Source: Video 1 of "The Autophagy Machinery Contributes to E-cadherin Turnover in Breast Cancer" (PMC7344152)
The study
The authors use human breast cancer cell lines to ask how autophagy, the process that delivers cell contents to lysosomes for degradation, relates to the adhesion protein E-cadherin and to cell-cell contacts. They induce autophagy by nutrient starvation (Hanks' Balanced Salt Solution) or rapamycin; dithiothreitol (DTT), which reduces disulfide bridges that support E-cadherin contacts, is their positive control.

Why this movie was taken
It belongs to a set of time-lapse films of cell monolayers. The file has no descriptive caption and the frames shown have no labels, so the condition is unsure: untreated, starved or DTT-treated. The cells are probably HCC1937, the line used in the neighbouring junction experiments, but this is not stated for the movie. It is a single grey-scale panel that looks like transmitted light, with no visible fluorescent marker. The methods give one image every 20 min for 20 h, which fits the 60 frames. No scale is given.

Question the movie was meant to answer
How do the cell layer, the cells' shapes and their contacts behave over time in this condition?

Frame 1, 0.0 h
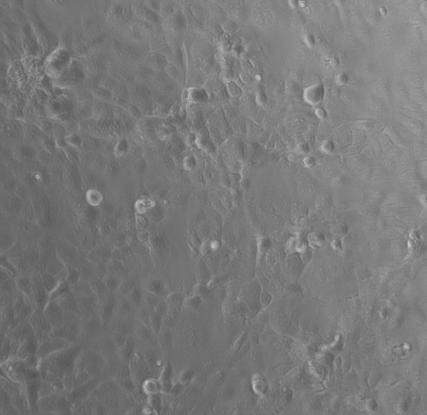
This is a sheet of human breast cancer cells, probably HCC1937, held together as an epithelium. In such cells E-cadherin molecules on neighbouring membranes bind each other in the presence of calcium, and catenins tie their tails to actin, so each contact can bear tension while being continually renewed by endocytosis and recycling. Starvation or rapamycin lowers mTORC1 activity and starts autophagy, in which autophagosomes carry cell contents to lysosomes. The study asks how that pathway relates to E-cadherin and contacts, whereas DTT would weaken adhesion more directly by reducing disulfides. Which condition applies here is unknown, and without a marker neither autophagy nor E-cadherin can be read; only cell shape and layer continuity can.

At the start the cells form a largely continuous layer. Most are spread so thin that they bend light little and their borders are faint, as expected of well-attached neighbours, though faint borders cannot prove intact junctions. A few thin, taut processes run between cells, suggesting local tension. Scattered over the sheet are rounded, refractile cells, some single and some clustered, plus a few rough, granular patches. The rounded cells could be entering mitosis, dying or loosely attached; their later respreading, division or fragmentation should distinguish these.

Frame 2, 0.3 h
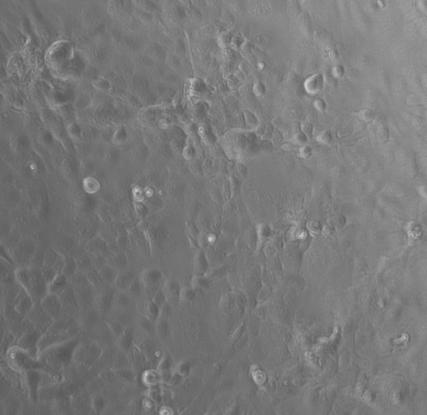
The layer stays joined over these 20 minutes, while individual cells remodel within it. Thin, spread cells still fill the spaces between the raised ones and no gap opens, so there is no sign yet of a general loss of adhesion. The whole field shifts together, so that displacement is not migration.

One refractile cell has changed most: its lobed body is now two small, bright, unequal bodies with a tiny particle beside them. This fits blebbing and fragmentation of a dying cell, in which actomyosin squeezes a cortex that is coming loose from the membrane, better than division into two equal daughters, though one interval cannot settle it. Its ring-like neighbour stays round and intact, so it remains unclassified.

Near the centre, a broad, smooth cell surface now has a sharp rim, perhaps a swelling or a lifting edge. Lower-left cells also show crisper, concave borders, which could mean tension, but a small focus change could do the same. Neither change identifies the treatment.

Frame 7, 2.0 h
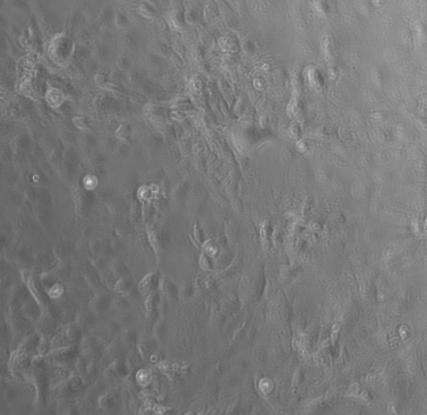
The sheet remodels locally without opening a clear gap, and one cell has probably divided. Toward the right edge, a low cell rounds up by 1.0 h, is two adjoining bodies by 1.4 h and has sunk back to two low areas by 1.7 h. Mitotic rounding, furrowing and respreading of daughters would give this order and speed, though no nuclear marker confirms it.

Near the centre, several small raised cells lose their rounded outlines as a diagonal band of aligned ridges emerges, clearest at 1.7-2.0 h. They are probably spreading and lining up under actomyosin tension shared through contacts. The smooth cell surface beside the band keeps its place throughout, so it is a persistent raised area; a lifted sheet edge or fluid-filled dome are both possible.

A lower-left cell draws in between 1.0 and 1.4 h and stays round, as does one at the upper left; neither has divided. An upper-right cell rounds, then loses its compact outline by 2.0 h, suggesting respreading.

The suspected dying cell's bodies stay together, so its fate remains open. At the lower edge, small rounded cells become granular, possibly by degeneration.

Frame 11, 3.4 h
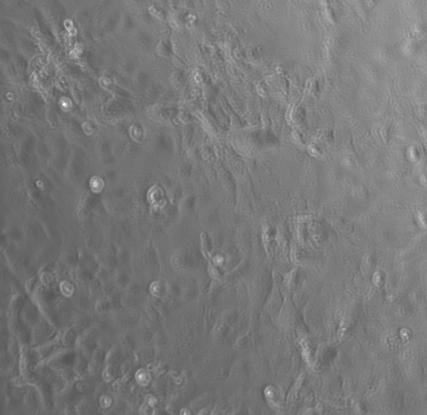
Rounding and collapse of individual cells now outpace respreading, while the layer around them still opens no clear gap. At the upper left, the large ring-shaped cell becomes a crescent by 2.7 h, then loses its outline and leaves a few small, bright bodies. This fits collapse and fragmentation of a dying cell better than mitosis. The round cell just below it shrinks abruptly into a bright, lobed body by 2.4 h, then stays a small, smooth sphere. Bleb-like contraction with loss of volume or detachment is likely, though death is unproven.

Several other cells shorten and round up more slowly, including an elongated one below the centre that is compact by 3.1 h. They may be entering mitosis or losing adhesion; none visibly divides. Left of centre, paired bodies come to share one outline, perhaps through bleb retraction, overlap or engulfment, so separate bodies need not mean completed fragmentation.

The central raised surface loses its crisp rim, suggesting partial flattening. At the lower left, ridges lengthen, probably under tension.

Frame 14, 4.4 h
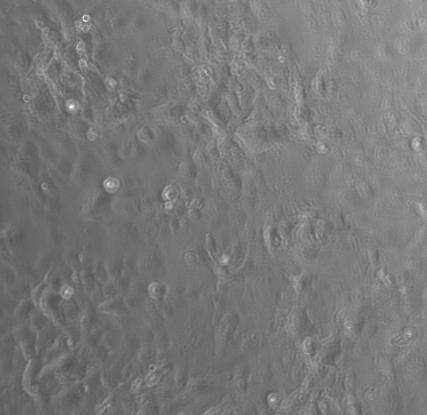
Two long-rounded cells now most likely divide, while the cells around them still show no clear opening. At the lower edge, a smooth cell that stayed round until 3.4 h draws out into a bright dumbbell by 3.7 h, with a small body at one pole, and is two adjoining bodies by 4.1 h; both are broader and dimmer by 4.4 h. On the right, another stays round until 4.1 h and is two adjoining bodies of similar size by 4.4 h. An actomyosin ring pinching one cell into two that then flatten fits this better than death, which would be expected to leave many small fragments; the polar body is probably a bleb. Without a nuclear marker, fragmentation is not excluded. The round cell at the lower left stays round, its fate open.

Left of centre, the shared outline slowly resolves into a large round body and a small attached one, supporting a bleb or fragment over engulfment.

Tension in the layer is probably being redistributed. At the upper left, cell strands draw out around smooth, darker spaces that may be thin cell or early gaps. Lower-left ridges bend into loops, and ridges converge on the central raised surface, whose rim sharpens again, weakening my earlier suggestion of flattening.

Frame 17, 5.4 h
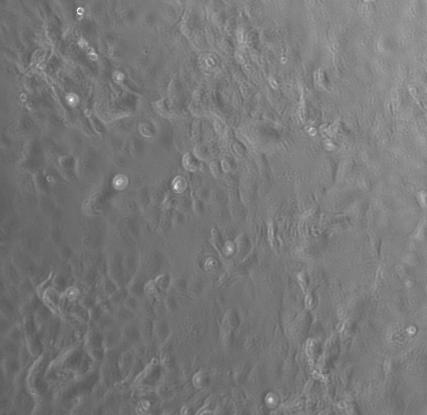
Rounding is now coordinated locally: several neighbours along the lower edge of the central ridged band draw up together, beginning around 4.7 h and forming a row of distinct round outlines by 5.4 h. As they do so, the ridges that converged beside the raised surface lose their sharp crossing. The cells are probably shortening and releasing tension as their attachments loosen, although rounding for mitosis cannot be excluded.

Division probably continues elsewhere. Below the centre, a cell round since 3.1 h is two adjoining bodies of similar size by 5.1 h, and both are wider and lower by 5.4 h, as expected of daughters starting to respread. The two bodies at the lower edge sink into a low diagonal ridge by 5.1 h, with no debris, which supports division there too. At the lower right, by contrast, a cell gives way to a chain of small spheres by 4.7 h, most likely blebbing and perhaps dying.

Left of centre, the attached small body merges into the larger one by 5.1 h, and a single compact cell remains. A retracting bleb fits this well, so the cell may still be alive. The lower-left round cell dims, weakening death as its fate. At the upper left, strands bow around smoother areas, but exposed substrate still cannot be established.

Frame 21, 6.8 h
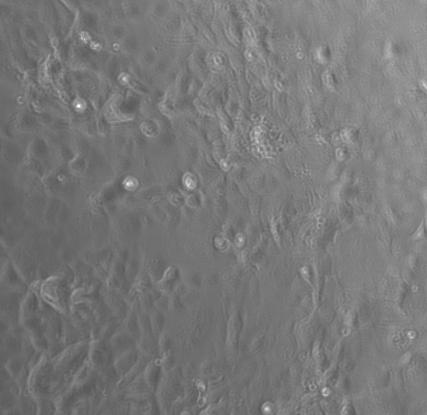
Cells in the layer now diverge between recovery and collapse. The central raised surface stays smooth until 6.4 h, then within 20 minutes becomes a rough cluster of small, bright bodies. Such abrupt, all-over blebbing fits a large cell, or a few closely packed cells, dying as actomyosin squeezes a failing cortex. This makes a fluid-filled dome or simple lifted edge less likely than I suggested. At the lower edge, another round cell brightens by 6.4 h and breaks into granular pieces by 6.8 h, probably another death.

The row of rounded cells behaves differently: most lose their round outlines by 6.1 h, so they probably flattened again, although one first shrinks to a small, bright sphere at 5.8 h and another stays compact. The lower-left round cell also opens into low, curved ridges, supporting survival. The pair from the suspected division stays two joined bodies until 6.1 h; by 6.8 h one is an angular, raised cell while the other has sunk beside it. Two daughters respreading at different rates would do this, so division is now the likelier reading. No clear gap opens beside the collapsing cells, but neither their cause nor the treatment can be inferred.

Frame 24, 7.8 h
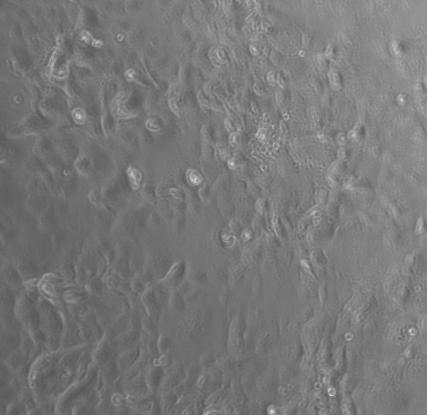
The central dying cell or cell group is now coming apart. Its tight mass of blebs resolves into many small round bodies by 7.1 h, then loosens, and a few lie apart from it by 7.8 h. This supports fragmentation, probably apoptosis, over reversible blebbing; the adjacent layer still shows no clear opening.

Recovery continues in other cells. Left of centre, a long-rounded cell elongates from 7.5 h and becomes angular by 7.8 h, probably starting to respread, while two low round cells nearby flatten. The raised cell of the suspected dividing pair draws into a teardrop with a thin process reaching back to where the other body flattened, probably a daughter regaining attachment; an elongating single cell would look similar.

At the lower edge, the granular pieces give way to one compact body by 7.1 h, which fades by 7.8 h; my call of death there was too firm, since bleb retraction and respreading, or detachment, could explain this. The upper-left strand shortens into a thick loop, probably contracting as its attachments yield.

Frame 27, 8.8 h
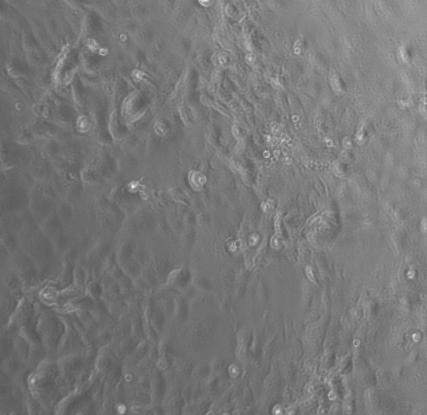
The angular cell left of centre that I read as starting to respread was instead on its way to collapse. By 8.1 h it breaks into irregular bright pieces, which string out by 8.5 h and leave a small, bright remnant with granules by 8.8 h. Blebbing and fragmentation of a dying cell fit best, its elongation perhaps reflecting uneven cortical contraction. Its round neighbour stays whole but shows a small body at its edge from 8.5 h, possibly a bleb.

The central dying group continues to disperse into separate small spheres, and fewer remain by 8.8 h; detachment or clearance by neighbours could explain the loss. Beside it, a chain of rounded cells joins into a curved body by 8.5 h, then gives way to low diagonal ridges, probably flattening back into the layer. Farther down, ridges gather into a raised whorl by 8.8 h, suggesting local contraction or loosening. The layer still opens no clear gap.

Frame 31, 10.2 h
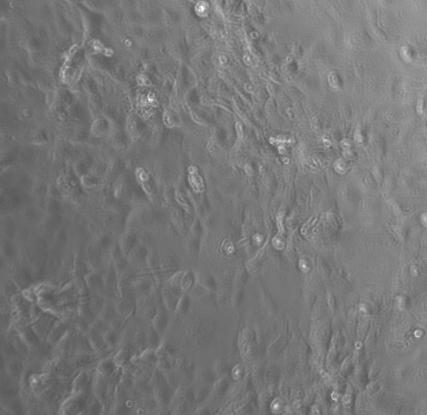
Another large cell in the layer now collapses, with a visible sequence. The oval, raised cell at the upper left stays smooth until 9.2 h, narrows to a crescent by 9.5 h, becomes a compact, lumpy body by 9.8 h and is a mass of small blebs by 10.2 h. Shrinkage followed by all-over blebbing suggests actomyosin contracting a failing cortex, probably in apoptosis, and resembles the earlier central collapse. A round cell close by instead flattens to a faint ring.

The layer is also flowing. Since about 2 h, cells and ridges at the upper left have slid toward the centre roughly two rounded-cell diameters farther than those at the lower left, so this is movement within the sheet rather than of the dish. Neighbours staying joined as they move suggests contacts that hold while rearranging; in other confluent epithelia, motion is correlated over ten or more cell sizes [PMC7075903].

Left of centre, the formerly round neighbour becomes lobed by 9.5 h, with a small body at one end, supporting blebbing. The remnant beside it resolves into a teardrop with a thin tail, so its complete fragmentation is less certain. The central fragments draw into a tight clump rather than keep dispersing; adhesion between them or movement of underlying cells could gather them. No clear gap opens.

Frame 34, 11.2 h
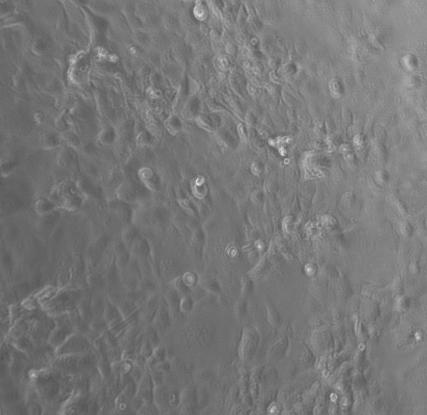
The blebbing upper-left cell loses its height faster than its fragments could have scattered across the sheet: its compact mass gives way to a low granular strip by 10.5 h and stays low. Rupture, detachment of the blebs, engulfment by neighbours or bleb retraction could all do this, so apoptosis is likely but unproven. Ridges sharpen around the strip and nearby cells take on distinct rounded outlines by 11.2 h, perhaps as neighbours contract or close in beneath the remains.

Left of centre, the teardrop broadens into a smooth, larger body, so I called its collapse and fragmentation too firmly; it is probably a surviving cell recovering from blebbing. Its neighbour keeps a refractile body against an intact outline.

New contraction appears elsewhere. Right of the persistent central clump, a low cell area becomes a raised patch with a folded edge by 10.8 h, while farther down a striated cell becomes lobed and granular. Below the centre, an oval cell rounds up by 10.8 h, from loosening or mitotic entry. No clear gap opens.

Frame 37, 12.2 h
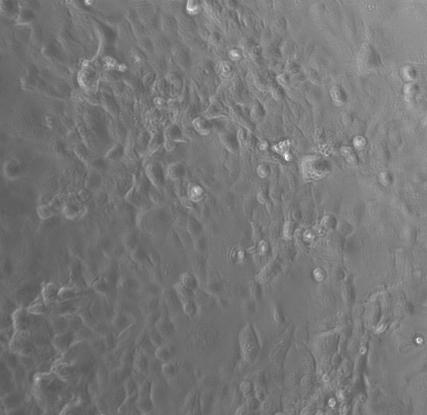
Left of centre, two neighbouring cells now diverge. The former teardrop loses its bright rim and becomes a low, broad oval by 12.2 h, supporting recovery by respreading. Its companion loses its smooth outline by 11.5 h, turns irregular around a persistent refractile body, then draws into a smaller, rounder form. Renewed cortical contraction and blebbing are likely; whether that body is the cell's own bleb or a fragment lying on it remains unclear.

Nearby cells are also changing their hold on the layer. A folded cell just above becomes compact by 11.9 h and ends beside a curved process, perhaps a remaining attachment resisting contraction, while another small cell rounds up next to the recovering one by 12.2 h. A branched ridge builds by 11.9 h, then shortens, suggesting transient tension.

At the upper left, the crescent draws into a rounder outline as its long strand bows, consistent with slackening. Lower-left ridges thicken into scalloped borders. Cells still cover the intervening areas without a clear gap.

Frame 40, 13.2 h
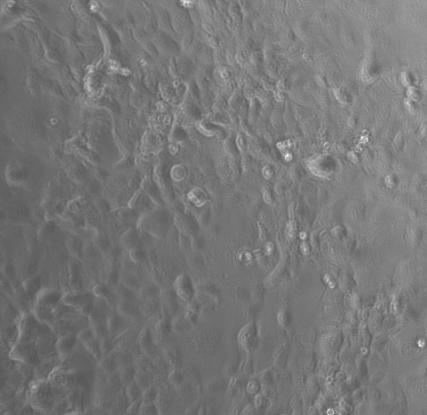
Rounding and respreading continue side by side, and the two neighbours left of centre keep their separate courses. The recovering oval cell stretches into a long, low form, supporting renewed attachment, while the small cell beside it completes its rounding into a smooth ring. Their companion becomes knobbly at 12.5-12.9 h, then regains a smoother outline by 13.2 h around its refractile contents; its blebbing may therefore be partly reversible.

Farther right, a round cell loses its outline from 12.9 h and becomes a string of small bright bodies by 13.2 h, most likely dying. Below it, another round cell becomes two small adjoining bodies in the last interval; division or blebbing could do this, and respreading would tell.

At the upper right, a broad triangular cell draws into a teardrop with a trailing process, probably contracting while one attachment holds. The clustered cells at the left instead flatten into low ridges. Smooth areas between ridges still cannot be called gaps.

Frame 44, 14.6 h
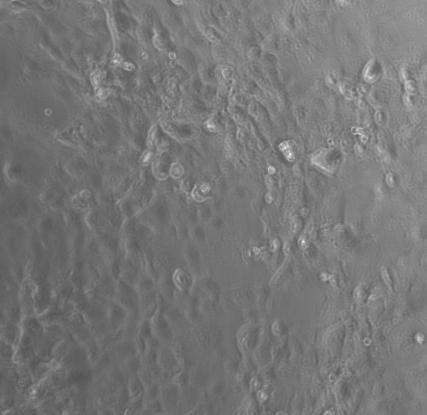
The two neighbours left of centre both lose ground, so their recovery was only temporary. The long, low cell draws into a crescent by 13.9 h and a cup-shaped body against the round cell by 14.2 h, probably contracting as its attachments yield. I was too quick to read its elongation as renewed attachment. Their blebbing companion rounds up at 13.9 h, breaks into lobes by 14.2 h and ends as a crescent holding a small sphere. A failing cortex and probable death now fit better than lasting bleb retraction. The round cell between them stays intact and undivided.

At the upper right, the teardrop draws into a smooth oval by 14.2 h, with only a faint trailing process at 14.6 h, consistent with loss of tension at its last attachment. The string of fragments below opens into many small rings by 13.6 h, supporting death. The paired bodies farther down differ from it: they are two of similar size at 13.6 h, and by 14.6 h one has dimmed and lengthened while the other stays bright. Daughters respreading unequally could do this, but so could a large bleb.

Lower-left scalloped borders meanwhile sink, suggesting flattening, and no clear gap opens.

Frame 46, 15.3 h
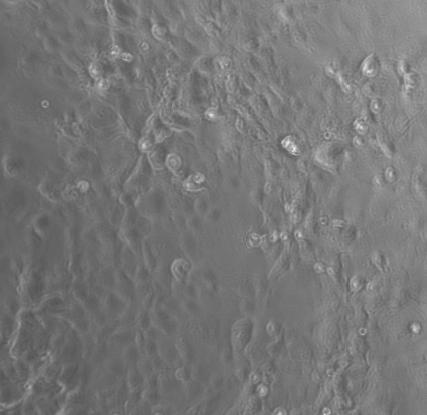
Tension now seems to gather at single points in the layer, while some damaged cells hold together. Left of centre, a small elongated body rounds into a compact node, and by 15.3 h taut strands radiate from it. The cup-shaped cell beside it narrows into an angular strand leading to the node, as expected if contraction pulls on its last attachments, and the round cell next to it stays intact and undivided. Their blebbing companion's crescent straightens at 14.9 h, then thickens into a compact body still bearing the sphere, so it has not dispersed.

At the upper right, the irregular bright pieces below the teardrop draw into one lobed, rounded body by 15.3 h. I took them too readily as death; bleb retraction or clumping of fragments is possible. The broad raised cell right of the central clump loses its sharp edge, suggesting flattening. Farther left, another cell contracts into a small, bright sphere. Lower-left ridges sharpen again, so their flattening did not last. No clear gap opens.

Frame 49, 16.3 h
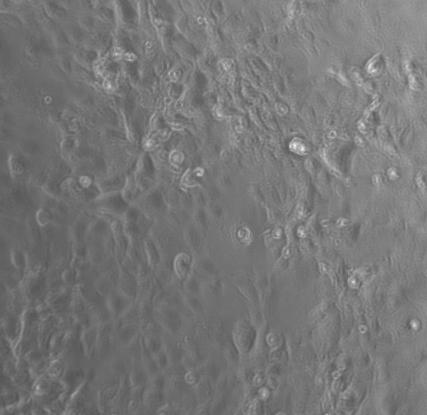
Tension spreads through the layer as contracted cells keep pulling on neighbours. Left of centre, the strand below the compact node lengthens, and by 16.3 h thin ridges meet at a second point farther down it, probably as contraction is passed on through remaining attachments. Smooth areas between them could be thinly spread cells or early gaps. The broad raised cell beside the central clump forms a cup by 15.6 h, folds by 15.9 h and ends with a straight, taut edge, so the flattening I suggested did not last.

Below and to the right of the clump, the two bodies that came from one round cell at 13.2 h separate and both become low, lengthened cells by 15.9 h. Both halves respreading makes division the likeliest reading.

Some rounding reverses: the small, bright contracted sphere left of the clump dims within 20 minutes and becomes a lower, irregular body, fitting respreading or bleb retraction. The leftmost cell of a row below instead becomes a separate ring by 15.9 h, from loosening or mitotic rounding.

The central clump becomes more compact, and the damaged cell left of centre opens into an angular form but keeps its sphere; neither disperses.

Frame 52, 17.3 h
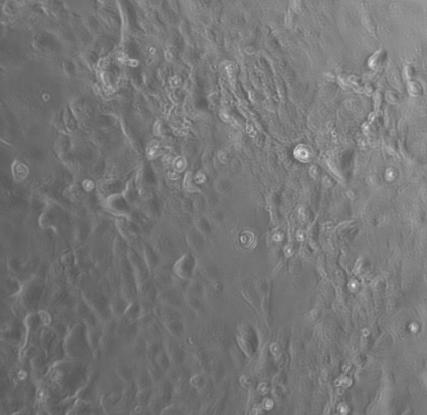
Pull within the layer now resolves into separate contracted cells. Left of centre, the lower meeting point of the strands draws into a curved rim by 16.9 h and a deep, cup-shaped fold by 17.3 h, while fewer strands radiate from the node above. Tension has probably shifted to the remaining attachments, lifting or folding the cell; its smooth hollow is not proof of a gap.

The central clump stays lobed until 16.9 h, then takes one round outline around a bright centre. Such cohesion weakens my earlier reading of complete fragmentation: recovery of a blebbing cell or tight packing of fragments would fit.

Rounding remains reversible elsewhere. At the left edge a cell draws into a ring, while the ring below it opens into an angular hook. Below the centre, a notched oval cell becomes angular, probably under traction. The damaged cell left of centre keeps its sphere, now lobed, so it is still not recovering clearly.

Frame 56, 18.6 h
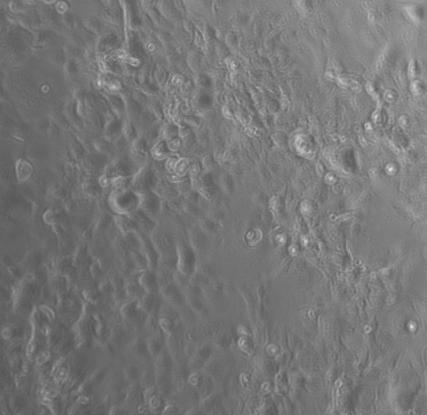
Contracted cells now part ways again. The central clump stays compact until 18.0 h, then opens into an irregular ring and becomes broader and dimmer by 18.6 h. A blebbing cell beginning to respread would do this, but so would swelling as its membrane fails, so the recovery I suggested is not yet shown. The raised cell beside it loses its taut edge and bulges around a dark hollow, probably as an attachment yields. At the upper right, the smooth oval fades into a low strand from 18.3 h, suggesting it respread.

Left of centre, the cup-shaped fold closes into a ring by 18.3 h, as expected if its rim contracts all round rather than toward one strand.

Elsewhere contraction goes further. Far below the centre, a large oval cell shrinks within 20 minutes and ends as a small, lobed body; on the right, a bright sphere breaks into a low granular patch by 18.3 h. Both suggest blebbing or death. Neighbours still show no clear gap.

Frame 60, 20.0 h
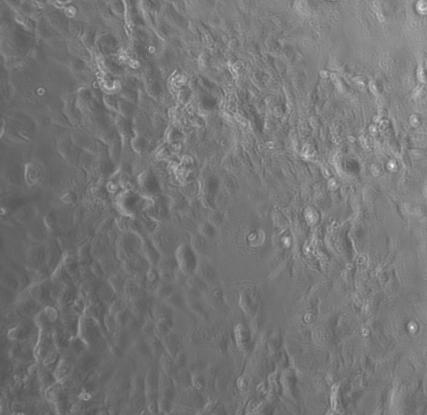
Local contraction and relaxation continue to the end. Left of centre, the ring reopens into a cup by 19.0 h, so its all-round closure did not last; a second hollow sharpens beside it and angular strands appear by 19.7 h, probably as tension shifts between remaining attachments. The rounded cluster nearby turns lobed, then irregular by 20.0 h, consistent with renewed blebbing.

The central clump loses its round outline by 19.3 h, leaving a low patch with a small bright remnant: respreading, rupture or partial detachment all fit. Far below the centre, the lobed body elongates by 19.3 h and ends as a smooth, low oval, so my suggestion of death there looks wrong and respreading is likelier. The round cell beside it becomes two adjoining, unequal bodies at 19.0 h and only low relief by 19.3 h; it may have divided and flattened at once, or lost its fragments.

Overall, cells repeatedly round, bleb and respread; several probably divide and some probably die, while the layer flows and rearranges without a clear gap. A layer that stays joined and keeps dividing argues against a strong loss of adhesion, but it cannot by itself identify the treatment, E-cadherin level or autophagy.

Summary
In an epithelial sheet, E-cadherin contacts linked to actin, together with adhesion to the substrate, resist actomyosin contraction. Here the layer held without a clear gap for 20 h while individual cells kept changing their grip. At 0.0 h most cells were thin and spread, with scattered rounded ones. Several round cells became two adjoining bodies that flattened again, at 1.4, 4.1, 4.4, 5.1 and 13.2 h, and probably divided. Others collapsed, as at the upper left between 2.4 and 3.4 h. A row of neighbours rounded together from 4.7 to 5.4 h, then mostly flattened by 6.1 h. Large, smooth raised cells or cell groups broke into blebs centrally at 6.4-6.8 h and at the upper left at 9.2-10.2 h, probably dying. Between about 2 and 13 h the upper-left cells slid toward the centre some three rounded-cell diameters farther than those at the lower left, so the sheet flowed within itself. From 15.3 h taut strands met at contracted nodes, probably carrying tension. By 20.0 h the layer looked more ridged and granular, though focus drift may contribute.

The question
The movie answers this partly. Cell shapes are shown best: cells rounded, blebbed, probably divided and flattened, seen in the rounded row at 5.4 h, the blebbing mass at 10.2 h and the oval cell far below the centre, low again at 20.0 h. The layer kept its cover, although smooth areas between strands cannot be proved to be cell-covered. The paper's two companion films behave differently: one has rounded holes by 2.0 h and the other by about 6.8 h, and both end with wide empty areas. Smooth, featureless area fell here from 6 to 3% of the field but rose from 6 to 16% and from 2 to 9% in those films. This movie is therefore the least disrupted of the three and is probably the untreated control, but none of the files is labelled and their optics differ. Contacts are only inferred, from strands such as those at 15.3 h and from cells moving together. Without a junction marker or a stated condition, the movie cannot show E-cadherin level or autophagy.

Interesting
1. Blebbing did not reliably mean death. Some blebbing cells became smooth again, which could reflect cortex repair, temporary loss of adhesion, or recovery after the start of apoptosis, known from other cells as anastasis [PMC6170572]. I am moderately sure of the shape reversal, less of survival. Tracking single cells with a caspase-3 reporter and a membrane-permeability dye would test it.

2. The layer flowed and pulled without tearing. The upper left outran the lower left for about 11 h, neighbours rounded together at 4.7-5.4 h, and strands later converged on a node and then on a second point below it (15.3-16.3 h). I am confident of the relative movement. That junctions transmit the force is a guess, since cells could also share a local cause or pull on the substrate. Laser cutting of strands, traction force imaging and low-dose blebbistatin, with labelled E-cadherin, would help.

3. At least five cells probably divided, four of them by 5.1 h. Each rounded, became two adjoining bodies and flattened, and two pairs respread unequally. In MCF10A breast cells, oncogenic Ras makes daughters respread unequally [PMC7614879]; whether anything similar acts here is unknown. Fewer later divisions could mean crowding or nutrient loss, but late ones are harder to recognise. I am fairly sure of the splitting, moderately of mitosis. A histone marker and EdU labelling, compared across conditions, would settle it.

